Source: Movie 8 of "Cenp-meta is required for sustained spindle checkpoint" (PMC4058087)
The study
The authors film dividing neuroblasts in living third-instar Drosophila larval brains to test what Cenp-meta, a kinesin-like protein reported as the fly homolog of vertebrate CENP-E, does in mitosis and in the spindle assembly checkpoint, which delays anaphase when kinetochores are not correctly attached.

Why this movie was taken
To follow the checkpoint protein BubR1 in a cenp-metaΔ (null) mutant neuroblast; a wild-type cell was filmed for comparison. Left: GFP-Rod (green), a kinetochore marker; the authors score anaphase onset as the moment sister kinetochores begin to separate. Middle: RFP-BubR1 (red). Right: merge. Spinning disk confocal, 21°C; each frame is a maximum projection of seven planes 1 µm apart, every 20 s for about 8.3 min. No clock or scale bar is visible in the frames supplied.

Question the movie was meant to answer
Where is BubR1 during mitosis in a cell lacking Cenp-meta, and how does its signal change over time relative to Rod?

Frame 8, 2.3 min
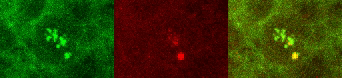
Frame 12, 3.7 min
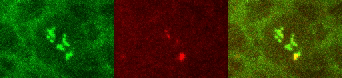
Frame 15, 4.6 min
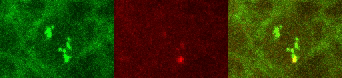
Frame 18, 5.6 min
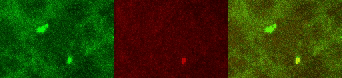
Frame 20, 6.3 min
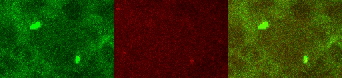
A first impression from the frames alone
Strong BubR1 on an unaligned chromosome does not hold back sister separation in the main set. Seen: the two Rod clusters of the main group draw apart from about 2.7-3.0 min and clearly by 4.6 min. The isolated focus stays the brightest BubR1 structure to about 5.0 min and is still visible at 5.6 min. Established: an unattached kinetochore normally delays anaphase through APC/C inhibition, although kinetochore BubR1 also serves attachment and alignment. Inference: without Cenp-meta, kinetochore BubR1 may be uncoupled from an effective arrest. The signal from one or a few chromosomes could be too weak, it could have arisen too late, or this BubR1 may not be signalling.

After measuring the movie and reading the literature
Chromosomes separate while one still carries checkpoint protein
In a fly brain stem cell lacking the motor protein Cenp-meta, most chromosomes split and move apart while one unaligned spot is still loaded with the checkpoint protein BubR1, which is exactly what the source paper reports for this movie.

First, what could not be tested: attachment of the focus, checkpoint output in this cell, its time since nuclear envelope breakdown, and how often wild-type cells with an unaligned kinetochore enter anaphase. No wild-type movie opened with BubR1 contains such a kinetochore, so the comparison the reader named as decisive is missing.

The event itself is real. In this cenp-meta null neuroblast the main kinetochore group splits while an isolated focus near one pole stays loaded with BubR1. The gap between the halves deepens from frames 9-10 (2.7-3.0 min) and reaches background by frame 13 (4.0 min). The focus keeps about 83% of its initial BubR1 at frame 10, 72% at frame 13 and 61% at frame 16, and is gone by 7.0 min. The main set has lost about two thirds by frame 10. Bleaching alone cannot explain that difference, since both are in the same exposures.

It is seen in 2 of 2 mutant BubR1 cells. In Movie 9 the spot is weaker: its peak is 76 at frame 7, when the Rod clusters are already apart, 45 at frame 8, and a faint 31 at frame 9. The single wild-type cell has no outlying focus; its plate BubR1 is still about half its start as the halves begin to part, then fades. So some BubR1 at the split is normal; a bright outlier is not seen in that cell. Two mutant Mad2 cells keep a spot near one pole, but without a kinetochore marker.

The interpretation is partly supported. Sister separation beside a BubR1-bright focus is seen. Uncoupling of BubR1 from arrest is an inference, and in its strong form it fits poorly: the authors report a Mad2-dependent delay, a colchicine response and slow cyclin B loss, which suggest a weak or unsustained checkpoint. Whether too few kinetochores signal, or Cenp-meta itself sustains the signal, is not decided by these movies; the authors' asp and colchicine data favour some direct role. Late arrival of the signal is unlikely. A non-signalling alignment pool, as described in human cells, remains possible.

None of this is new. The abstract, Results, title of Fig. 3, and Fig. 3E with arrowheads on this very focus state the finding, and the Discussion weighs the graded-signal and direct-role alternatives. I add only an approximate intensity curve and the note on residual wild-type BubR1. Correct, but already the paper's own conclusion, so the score is low.

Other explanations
1. Graded signal only: one or two signalling kinetochores make too little inhibitor, with no special defect. For: one focus in each mutant BubR1 cell; the authors cite Collin 2013 and Dick and Gerlich 2013 (those papers not opened by me). Against as the whole story: mitotic index 3.48 in cenp-meta asp vs 7.40 in asp, and 6.82% premature sister separation after 60 min colchicine vs 0.18% in wild type. About 40%.
2. Cenp-meta directly sustains checkpoint output, perhaps via BubR1 activity: the authors' alternative, mechanism untested by their own statement. About 40%.
3. The BubR1 seen serves attachment or alignment and does not signal. For: the major Bub1-dependent pool in human cells supports alignment but not the checkpoint (PMC4963475). Against: Mad2 also persists near a pole in the same genotype, though the two were never imaged in one cell. About 12%.
4. Signal arose too late: unlikely in this cell, the focus is bright from frame 1, about 2.7 min or more before the split; earlier history is not filmed. About 4%.
5. Artefact, neighbouring cell, or pole-accumulated Rod: unlikely; in both channels, converges with the lower half and fades with exit. About 4%.
6. No true anaphase: rejected; the gap reaches background and the halves reach opposite sides.

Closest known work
PMC4058087 (opened, source): same claim, same cell, same movie; nothing is left as new except an approximate intensity curve. PMC4963475 (passages opened): human cells, two BubR1 pools, the major one for alignment and not the checkpoint; different system, bears on rival 3. PMC5155540 (passages opened): Drosophila neuroblasts, BubR1 motifs and mitotic timing; the passages read do not report this event. Abstracts only: PMC7292645, PMC4169584, PMC7098889. Collin 2013 and Dick and Gerlich 2013 known only through the source Discussion.

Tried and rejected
K-means sister distance: unstable, replaced by the axis profile. Two-line fit to focus decay: break at 3.3 or 4.9 min depending on window, so no link between its loss and anaphase onset is claimed. Movie 9 tracker: from frame 9 it stayed behind because frame 8 fell just under its threshold, so its later values are not used; the fixed-window search gives a faint spot, 31, at frame 9.
Measurements against the reading: (a) wild-type BubR1 is not absent before the split: smoothed peak 102 at frame 2, 64 at frame 7, 50 at frame 8, 22 at frame 10 (repeated in 28), with the Rod gap narrowing to 0.20 at frame 7 and 0.15 at frame 8; some BubR1 at the start of separation is therefore normal in the plate, and 'totally undetectable' at metaphase is a little strong. What differs in the mutant is an outlying focus still at 83% of its start. (b) In Movie 9 the spot lies beside the separating clusters rather than at a pole, and is nearly gone by frame 9, less lasting than in Movie 8. (c) The focus in Movie 8 declines throughout.

